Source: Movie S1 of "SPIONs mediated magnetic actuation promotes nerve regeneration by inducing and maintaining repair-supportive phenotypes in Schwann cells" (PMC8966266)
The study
The authors load Schwann cells, the glia of peripheral nerves, with superparamagnetic iron oxide nanoparticles (SPIONs), apply a gradient magnetic field (MF) so that the particles exert small forces on the cells, and test how the cells respond, in culture and in rats with a crushed sciatic nerve.

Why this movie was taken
It is part of the culture experiments. RSC96 cells (a rat Schwann cell line) were incubated with SPIONs and kept in the field of a permanent magnet placed to the right of the dish (about 6 T/m at the dish centre); the label reads "RSC96 cells+SPIONs+MF". Green is the fluorescence of Rhodamine 6G inside the SPIONs, so it shows particles, not a cell protein; grey is the transmitted-light image. Single panel, confocal time-lapse, one frame every 5 min for about 10.5 h. Scale bar 100 µm. White arrows and dashed circles were added by the authors to point out two sets of cells. No untreated control is shown in this movie.

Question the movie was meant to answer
What do the shape and behaviour of SPION-loaded Schwann cells look like over several hours in a magnetic field?

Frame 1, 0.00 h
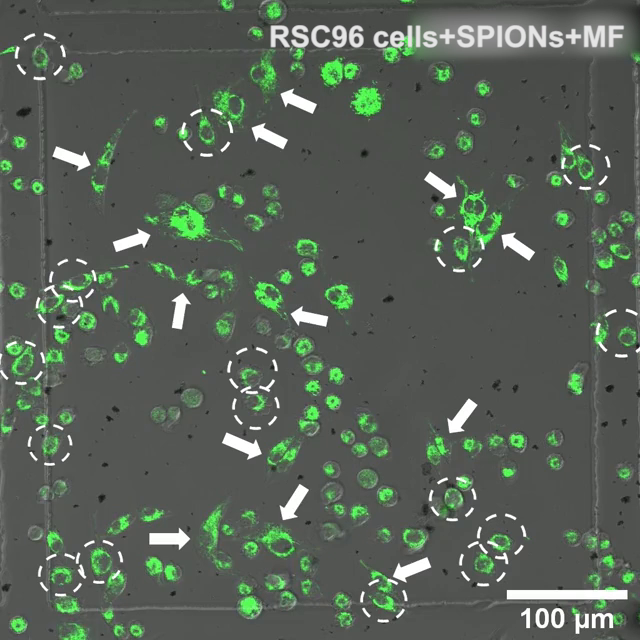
Schwann cells ensheath peripheral axons; after nerve injury they dedifferentiate into mobile repair cells that elongate, divide, clear debris and guide regrowing axons. Their shape depends on integrin adhesions and on actin and microtubules, which also sense force. Here RSC96 cells carry SPIONs, so the field gradient can pull on them from within, toward the magnet. The experiment asks whether this small, sustained load changes how they spread, extend processes or move.

Nearly all the cells already hold particles. Rhodamine 6G signal sits in grains and rings around a dark oval that is probably the nucleus, as expected if the particles were endocytosed and gathered in perinuclear endosomes and lysosomes, although this image cannot identify the compartment or exclude some particles on the surface. Loading is uneven, with some cells packed and others faint.

The population is mixed. Many cells are round and about 15 µm wide, so they are weakly spread; they could be newly settled, dividing or unhealthy. Many arrowed cells are spread or spindle-shaped, and some send particle-bearing processes tens of micrometres long, whereas most circled cells are compact and oval. Processes point in various directions, with no obvious common alignment toward the magnet. Without an untreated control, later changes cannot be assigned to the field from this movie alone.

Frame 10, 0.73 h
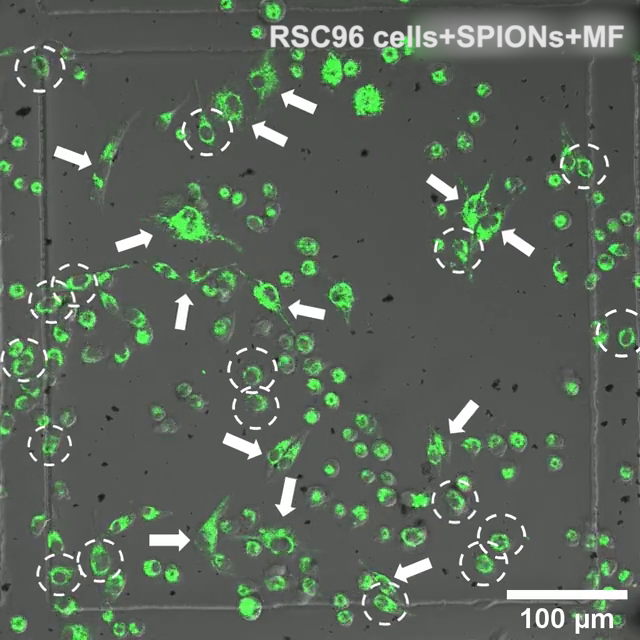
The culture is dividing while some of its cells polarise. Two large, round cells with particles scattered throughout and no clear dark nucleus, one left of the central circled pair and one below and to the right of it, each became two smaller cells within about 20 minutes. That fits cytokinesis, and both daughters kept particles, as expected if loaded vesicles are shared out at division. So some of the round cells noted at the start were mitotic, and SPION loading does not block division in these cells. Neither was circled by the authors.

Several arrowed cells are extending or thinning processes: one beside the centre now has a fine process at each end, a lower one reaches toward its neighbour, and the left member of the right-hand pair lengthens a short upward bud into a particle-filled arm. Particles enter some of these processes, probably in vesicles carried along microtubules while actin drives the tip. The processes point several ways, and the upper-left circled cell shifted about 7 µm across the magnet axis, so these cells are not simply being dragged toward the magnet. Most circled cells remain compact.

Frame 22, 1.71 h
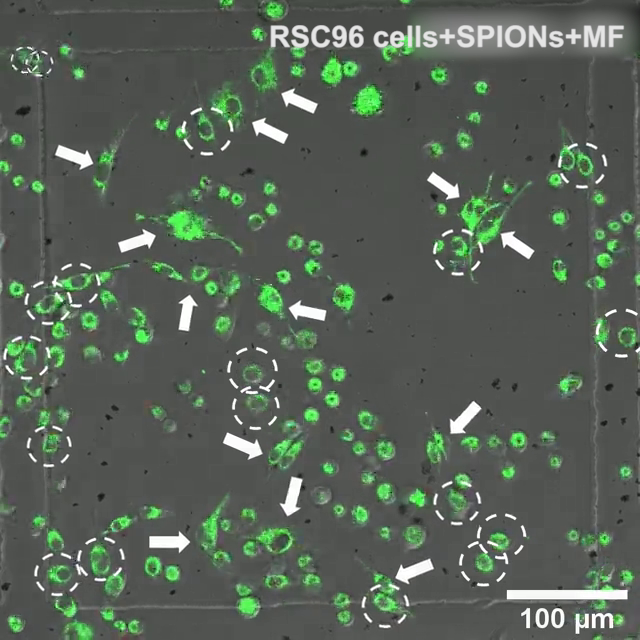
The Schwann cells keep dividing and remodelling their processes, with no common pull toward the magnet. At the upper left, the circled cell became two small, faintly loaded cells between about 1.1 and 1.3 h, and a round cell above the central arrowed cell also split, at about 1.2 h. The authors split one circle into two at that first division, so the circles may mark cells expected to divide.

Among the arrowed cells, the large one at left drew in its ragged edge and became bipolar, with particle-filled processes on opposite sides. One of the right-hand pair turned a faint, broad extension, already lying up and toward the magnet side at 0.00 h, into a sharp, particle-bearing process roughly 40 µm long, mostly in the last 10 minutes. The path was therefore in place early; what changed was probably that a thin sheet condensed into an arm as microtubules entered and vesicles followed.

The lower arrowed cell keeps a thin thread toward its neighbour, barely loaded, so that contact is not clearly lost. Particle force may bias this remodelling, but ordinary Schwann cell motility could also explain it.

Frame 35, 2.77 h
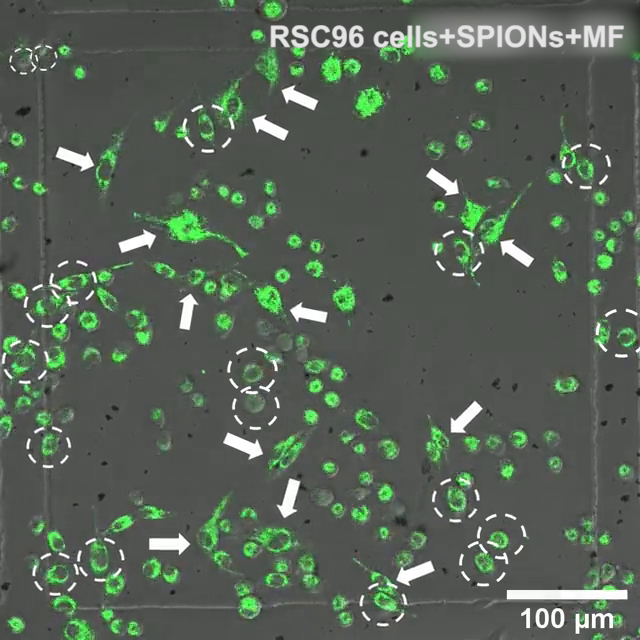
The Schwann cells are now mostly keeping some processes and emptying or withdrawing others, so polarity is settling cell by cell. In the right-hand arrowed pair, the long process toward the magnet side holds its length for the hour, whereas the neighbour's arm beside it has gone. The large bipolar cell keeps both arms, and the lower-right one is thicker with particles. Persistence like this probably reflects firm adhesion at the tip and bundled microtubules along the shaft, while unsupported arms are drawn back by actomyosin.

Some circled cells are polarising too: at lower left, one has narrowed and lengthened slightly (about 24 to 27 µm), and its fine upward process, a pale thread since 0.00 h, is now plainer across the magnet axis. No circled cell divides in this hour, but an uncircled ringed cell above the bottom arrow does: it rounds, its particles scatter over the nucleus by about 1.7 h, and it is two loaded cells at 2.36 h. Both daughters later turn angular, so circles do not mark every division.

Most round cells stay round. A brightly loaded cell left of the lower-right circles, ragged since about 0.3 h, breaks into fragments by about 2.2 h and is gone by 2.36 h, probably dying or detaching. Particle loading alone therefore does not predict elongation.

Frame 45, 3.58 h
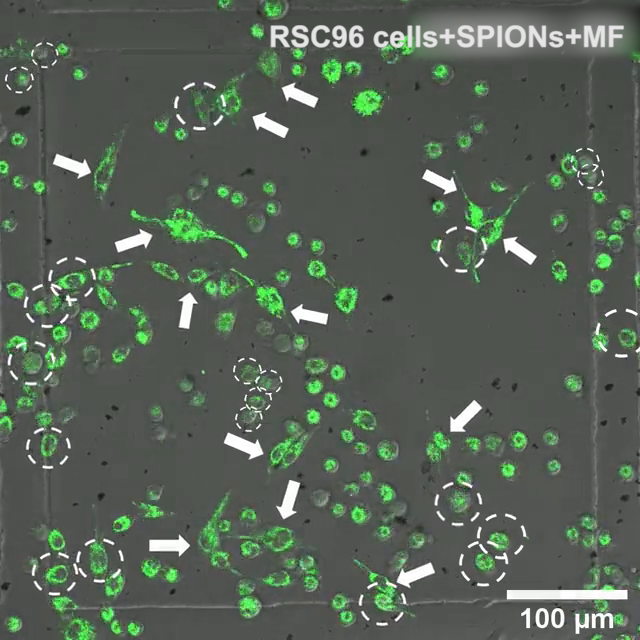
Several Schwann cells complete division in this interval, which supports the idea that the circles mark dividing cells. The lower cell of the central pair becomes two by about 3.0 h, the upper by about 3.3 h, and the upper-right circled cell by 3.58 h, after losing its clear nuclear ring. The lowest circled cell of the left-hand cluster is now round and diffusely labelled, so it may be entering mitosis. In mitosis, nuclear envelope breakdown and rearranged microtubules would let the perinuclear vesicles scatter; signal also dims as cells round out of focus.

Arrowed cells meanwhile keep polarising. The large bipolar cell packs more particles into its left arm, the central arrowed cell fills a process roughly 25–30 µm long that was faint before, and the left member of the right-hand pair fills its upward arm while its body narrows. These arms point away from the magnet, so simple dragging cannot explain them; adhesion and cytoskeletal growth probably do. The topmost arrowed cell loses its tail and rounds, so polarity remains reversible.

A lightly loaded cell beside the dividing central pair moves about 55 µm past it, across the magnet axis, while its neighbours stay put, so it probably crawls.

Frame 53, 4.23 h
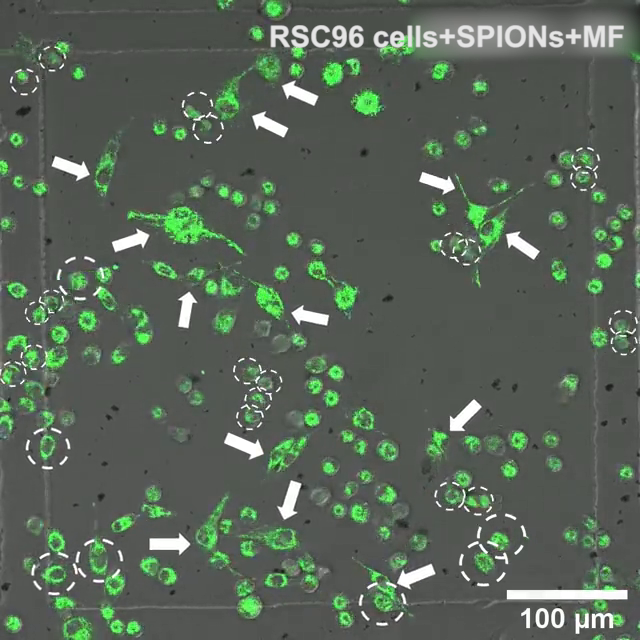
Division now dominates: six circled Schwann cells each become two within about 40 minutes. The lowest of the left-hand cluster splits by 3.66 h, as its rounding suggested, then the uppermost of the lower-right group, the top cell, the one beside the right-hand arrowed pair, a second left-cluster cell and the far-right cell. This strongly supports the circles marking cells the authors saw divide.

The top cell, a spindle with a long upward process earlier, goes from irregular to round by 3.83 h and to two cells by 3.99 h. In the left cluster, a spindle-shaped cell draws in its long process and rounds, probably entering mitosis. Such rounding usually combines adhesion loss with cortical actomyosin tension, and it shows that an elongated, loaded cell can give up its arms to divide. Daughters retain particles and pairs separate along different axes, so no magnetic alignment of division is evident; whether the field changes division rate needs a control.

Arrowed cells mostly hold their polarity: the large bipolar cell keeps both arms, and an upper cell strengthens a process toward its rounded neighbour.

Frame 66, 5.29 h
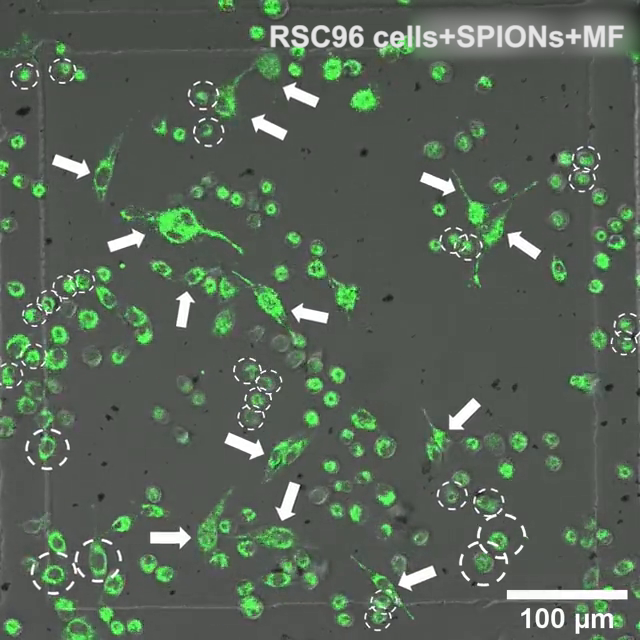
The Schwann cells shift from dividing to separating and re-polarising. Only two circled cells divide now: the left-cluster cell that had just rounded, by 4.40 h, confirming that rounding was mitotic entry, and the lowest circled cell, by 4.72 h. Some earlier sisters sit well apart, including the upper-left pair (about 30 µm between centres at 4.23 h, 34 µm now), probably by re-adhesion and crawling. The four central daughters stay round and close, so respreading is slow or incomplete.

The central arrowed cell strengthens processes at opposite ends, and the right-hand lower arrowed cell refills a fine arm of roughly 15–20 µm, pointing upward and slightly away from the magnet. Specks of signal had marked its tip at the same spot while the shaft was dark, so the arm probably persisted as a thin thread that vesicles re-entered. The large bipolar cell keeps both arms while its particles leave a clearer dark nucleus, suggesting vesicles repositioned around it.

The fastest mover is a lightly loaded cell beside the central daughters, which travels about 50 µm across the magnet axis in an hour, back along the side it had crawled down around 3 h. The reversal, the still neighbours and its angular outline favour crawling over drift. Particle pull is unlikely to drive it.

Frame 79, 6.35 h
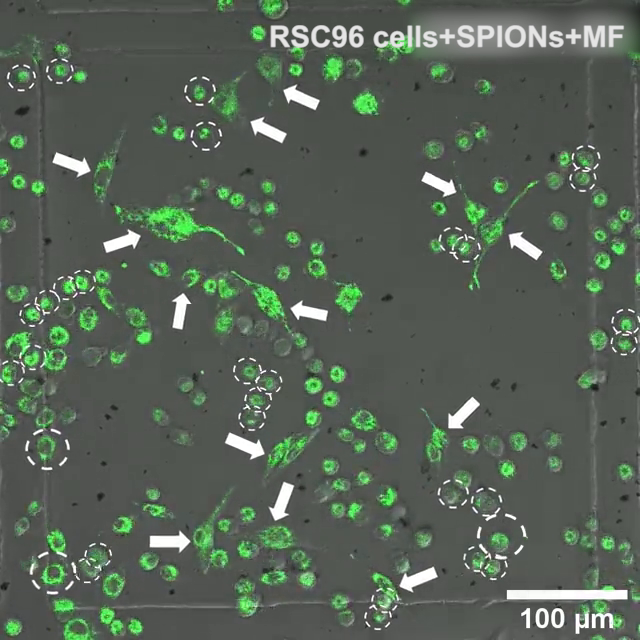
Two more circled Schwann cells divide while the arrowed cells keep redistributing polarity. At lower left, an oval cell with a clear nucleus elongates until 5.86 h, is round with scattered particles at 6.02 h and is two cells by 6.35 h. This supports mitotic rounding and vesicle dispersal, and is another elongated, loaded cell that divides. One of the lower-right circled cells also splits, by 5.86 h.

The lower cell of the right-hand arrowed pair now spans about 100 µm, with particles filling two opposing arms, one toward the magnet side and one downward; vesicle transport along microtubules probably loads both. Its neighbour's upward arm fades. The large cell's particles spread from its body into a broadened left arm, again obscuring the nucleus.

Other arms lose particles or go: the bottom arrowed cell's two arms darken from about 5.6 h, but the upper tip still shows a bright speck at its old position, so that arm has probably thinned and emptied rather than withdrawn. The upper pair's link is interrupted, and a lower cell draws in its leftward process and broadens into an oval. Probably adhesion and contractility, rather than particle load alone, decide which arms survive.

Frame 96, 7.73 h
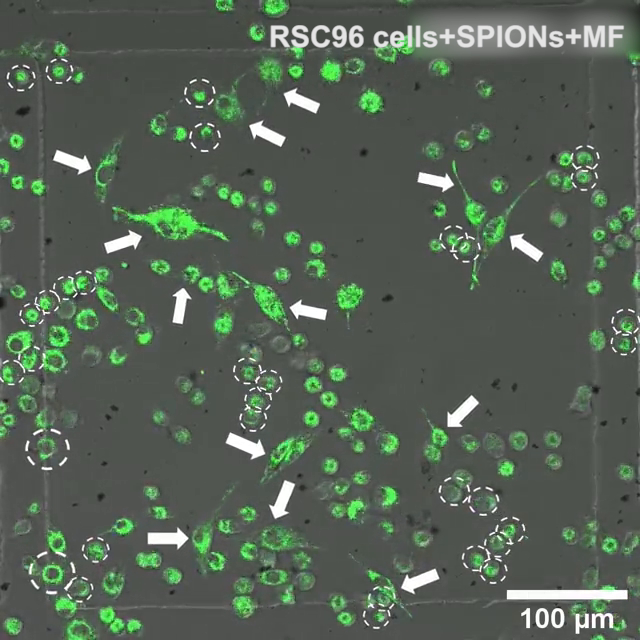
The Schwann cells are now mainly refilling or withdrawing arms, with less division. The bottom arrowed cell's upper arm, dark along its shaft, is lined with particles again from about 6.7 h out to the tip it never moved, and the lower arm follows at about 7.4 h, so the two span roughly 70 µm diagonally across the magnet axis. Refilling a standing thread would be quicker than building an arm. Its neighbour up and to the left spreads into a tapered shape pointing toward the magnet. The right-hand pair's left member refills its faint upward arm with particles, while its partner's magnet-side arm keeps its length but thins and loses signal. Arm persistence and particle content can therefore separate, probably because adhesions and microtubules hold the arm while vesicles move along it.

The large bipolar cell narrows its left arm and withdraws its magnet-side arm by about 20 µm, between about 7.4 and 7.7 h, against the expected pull; actomyosin contraction is a likely cause.

The remaining large lower-right circled cell divides between 7.00 and 7.24 h, and the lower-left daughters move apart to about 35 µm, probably by crawling. Under the arrow above the lower-right circles, two adjoining loaded cells, close together since the start, now sit clearly apart and compact.

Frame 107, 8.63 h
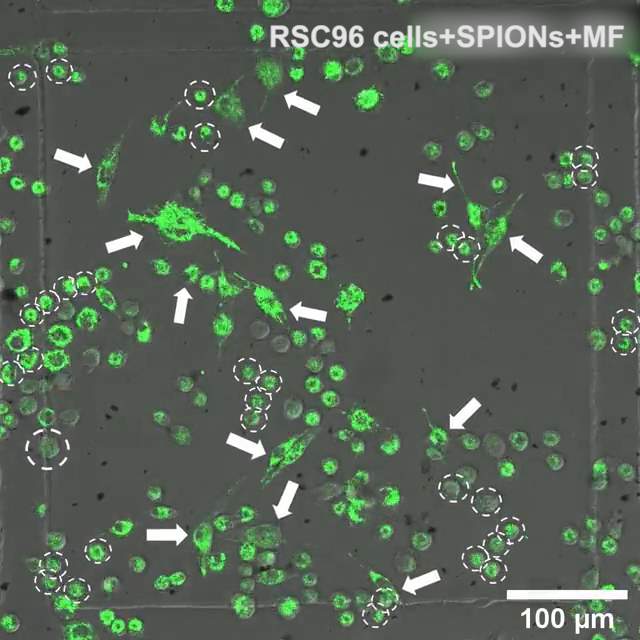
The Schwann cells are still re-polarising, without a coordinated response toward the magnet. The large bipolar cell re-extends its magnet-side arm by roughly 15 µm, mostly by 8.3 h, reversing the earlier withdrawal; its far arm pulls in by about 10 µm only after 8.47 h. That order does not suggest one linked step of front advance and rear contraction, so each tip is probably governed by its own adhesion, although particle pull could bias either. The right-hand pair's magnet-side arm goes dark over its outer part at 8.63 h while its far tip stays visible in place, so it is thinned, emptied or out of focus rather than withdrawn. The lower central arrowed cell's magnet-facing taper, still spread at 8.47 h, is largely gone by 8.63 h and its body is blunt. Next to the central arrowed cell, a rounded cell turns angular and sends up a fine process, and the cell below it grows a tail downward, so late polarisation continues across the magnet axis.

The large ringed cell at lower left loses its clear nucleus by about 8.30 h and is two cells by 8.63 h, and an uncircled round cell below the lower central arrowed cell becomes two by 8.47 h. The remaining large circled cell at left now shows dim, scattered particles without a clear nucleus, so it is probably entering mitosis.

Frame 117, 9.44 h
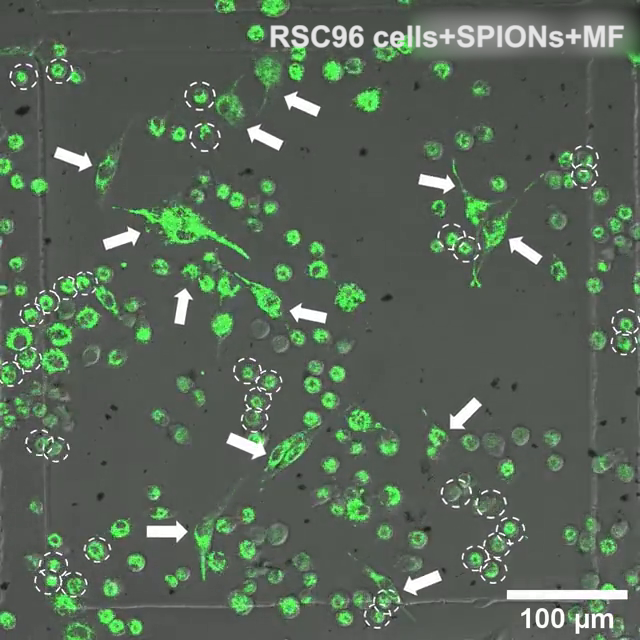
The Schwann cells are still re-polarising, and two large cells that rounded have both divided. The dim circled cell at left is two cells by 9.20 h, confirming that its scattered particles marked mitosis. The lower central arrowed cell, spread at 8.47 h, is round and pale by about 8.87 h, stretches at 9.28 h and is two pale cells at 9.36 h. So an arrowed, long-spread cell also gave up its shape to divide, about half an hour after rounding; its particles dim as it rounds, probably because vesicles scatter and the cell lifts out of focus. A ringed, uncircled cell just below it rounds by about 8.8 h and is smaller by 9.03 h, probably also after dividing.

Elsewhere arms are kept on both sides. The right-hand pair's magnet-side arm carries signal along its length again within about 20 minutes, as a thin, beaded process, perhaps with vesicles spaced along it. The large bipolar cell lengthens both arms, its far arm by about 10–15 µm to where it had been before, and the lower-left arrowed cell narrows into a spindle of roughly 90 µm across the magnet axis. Beside the central arrowed cell, the new upward process shrinks as a small loaded cell moves up past it. Local adhesion and cytoskeletal turnover still explain this better than simple pulling.

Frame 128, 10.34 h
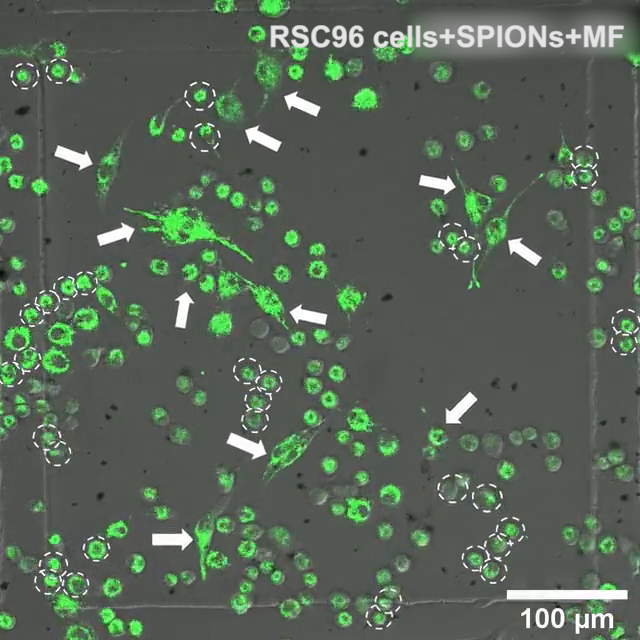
The Schwann cells still gain and lose polarity individually. The bottom arrowed cell collapses its arms between about 9.77 and 9.93 h; by 10.34 h two compact bodies lie where the spindle was, either daughters or overlapping cells that have separated. A round cell beside the upper far-right circled pair sends up a fine process about 25 µm long, in the direction of one it had until about 3.3 h. The lower daughter of the top circled pair grows a fine tail of about 12 µm, some six hours after its division, so daughters can polarise late. The large bipolar cell's far arm shortens and splits into several short processes as its magnet-side arm holds. Such branching probably reflects competing actin protrusions with uneven adhesion.

One loaded cell travels about 40 µm from below the central daughters, away from the magnet, and ends beside the lower-left arrowed cell's long process. It probably crawls; contact guidance is possible but untested. Right of the lower-right arrowed cell, an uncircled round cell becomes two smaller ones by about 9.6 h. The two daughters of the lower central arrowed cell sharpen and show particles again, so both inherited a share.

The right-hand pair's magnet-side arm persists. Elongation and division continue under load, but attributing either to the field needs a control.

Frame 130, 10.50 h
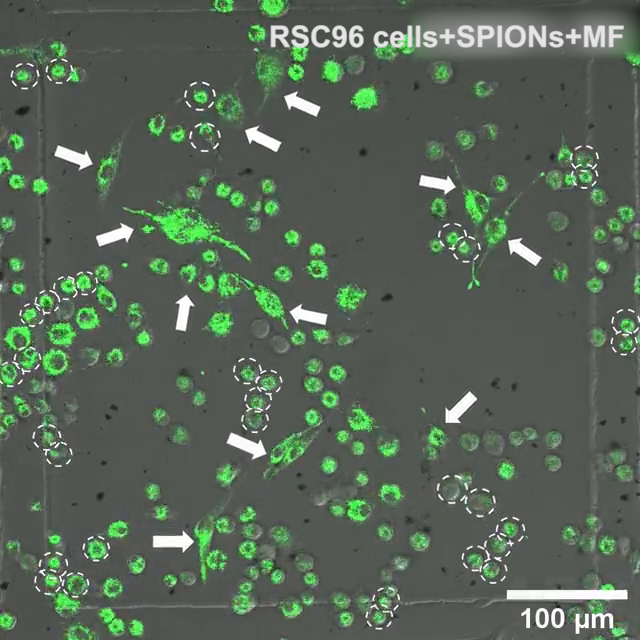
The Schwann cells are still trimming processes in these last ten minutes, with no clear new division. The large bipolar cell resolves its branched far arm into one main process: a lower branch has gone by 10.50 h, leaving only a detached-looking patch of particles, while the magnet-side arm holds. Its particles also cover the nuclear region again. This fits competition between protrusions, with the better-adhered branch probably surviving. Beside the top circled pair, a loaded cell's curved tail goes dark near the body by 10.42 h and the body rounds, but a pale remnant stays where the tip was, so the tail may have thinned or broken rather than been fully withdrawn.

The right-hand pair keeps its magnet-side arm, though thinner and dimmer, so vesicles may have left it or shifted out of focus. A pale circled cell at lower right moves about 7 µm, mostly away from the magnet, and the cell that travelled earlier stays near the lower-left arrowed cell's process. Loaded cells therefore remain dynamic to the end, with no shared drift toward the magnet; whether the field biases their shape remains unresolved here.

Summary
Schwann cell shape reflects a balance between adhesion, microtubule-supported arms and actomyosin contraction; endocytosed particles could add a pull toward the magnet. The loaded cells began mixed: many compact and round, others spread or spindle-shaped. From 0.7 to 1.7 h some arrowed cells extended, filled or thinned processes, and the large one became bipolar. Nine of the 17 circled cells divided between about 3 and 4.2 h, the last by 9.20 h, and uncircled cells divided from the first 20 minutes to about 9.6 h. By 10.50 h every circled cell had been replaced by a pair, with both daughters usually keeping particles. Several cells rounded and their particles scattered before splitting, as expected at mitotic entry.

Arrowed cells repeatedly filled, emptied and sometimes withdrew arms. The large bipolar cell and one of the right-hand pair kept opposing arms for hours, but the lower central arrowed cell rounded by 8.87 h and divided at 9.36 h, and the bottom one lost its arms by 9.93 h. Some apparent losses were only of particle signal: the tip stayed in place and the arm refilled along the same path. Arms pointed in several directions. Long-lived cell tracks showed no net movement toward the magnet (median about 0.1 µm per hour, slightly away). Probably local adhesion and cytoskeletal turnover decided which arms survived.

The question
The movie answers the descriptive question clearly for individual cells: under load in the field, some Schwann cells become or stay elongated, with changing processes, while others remain compact, and both kinds can divide. The frames from 0.00 to 2.77 h show arm growth and polarisation, those at 3.58–5.29 h most of the circled divisions, and those at 8.63–10.50 h persistence, retraction and the division of an arrowed cell. Most cells outside the arrows stay round, so elongation is not universal.

It does not show that the field causes any of this. Particles alone, recovery after plating or ordinary motility could explain it, and the authors chose the marked cells. Cells without particles, without the field and without either are needed.

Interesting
Daughters often stay round long after division: the four central ones hardly spread between about 3.3 and 10.5 h, and one daughter of the top pair grew a fine tail only about six hours after dividing. Weak adhesion, particle stress or a trait of this line could be responsible. I am confident of the observation, not the cause. Respreading times with and without particles, field and laminin, with paxillin imaging, would test it.

Elongation and division are successive states rather than separate cell types: the top circled spindle, a left-cluster spindle, the elongated lower-left cell and the lower central arrowed cell all lost their shape, rounded and divided. Stable arms might still accompany a delay in division. I am confident that elongated cells can divide, not of how often; tracking every cell with a cell-cycle reporter would test it.

Particles move within cells independently of the magnet direction, for example into the large cell's far arm by 6.35 h, and signal can leave a shaft whose tip persists and return later, as in the bottom arrowed cell between 5.6 and 6.7 h. Particle fluorescence is therefore an unreliable measure of arm length. Motor-driven vesicle transport may outweigh the pull, though focus shifts contribute. I am moderately sure; lysosome labelling, a membrane marker, z-stacks, nocodazole and field reversal would help.

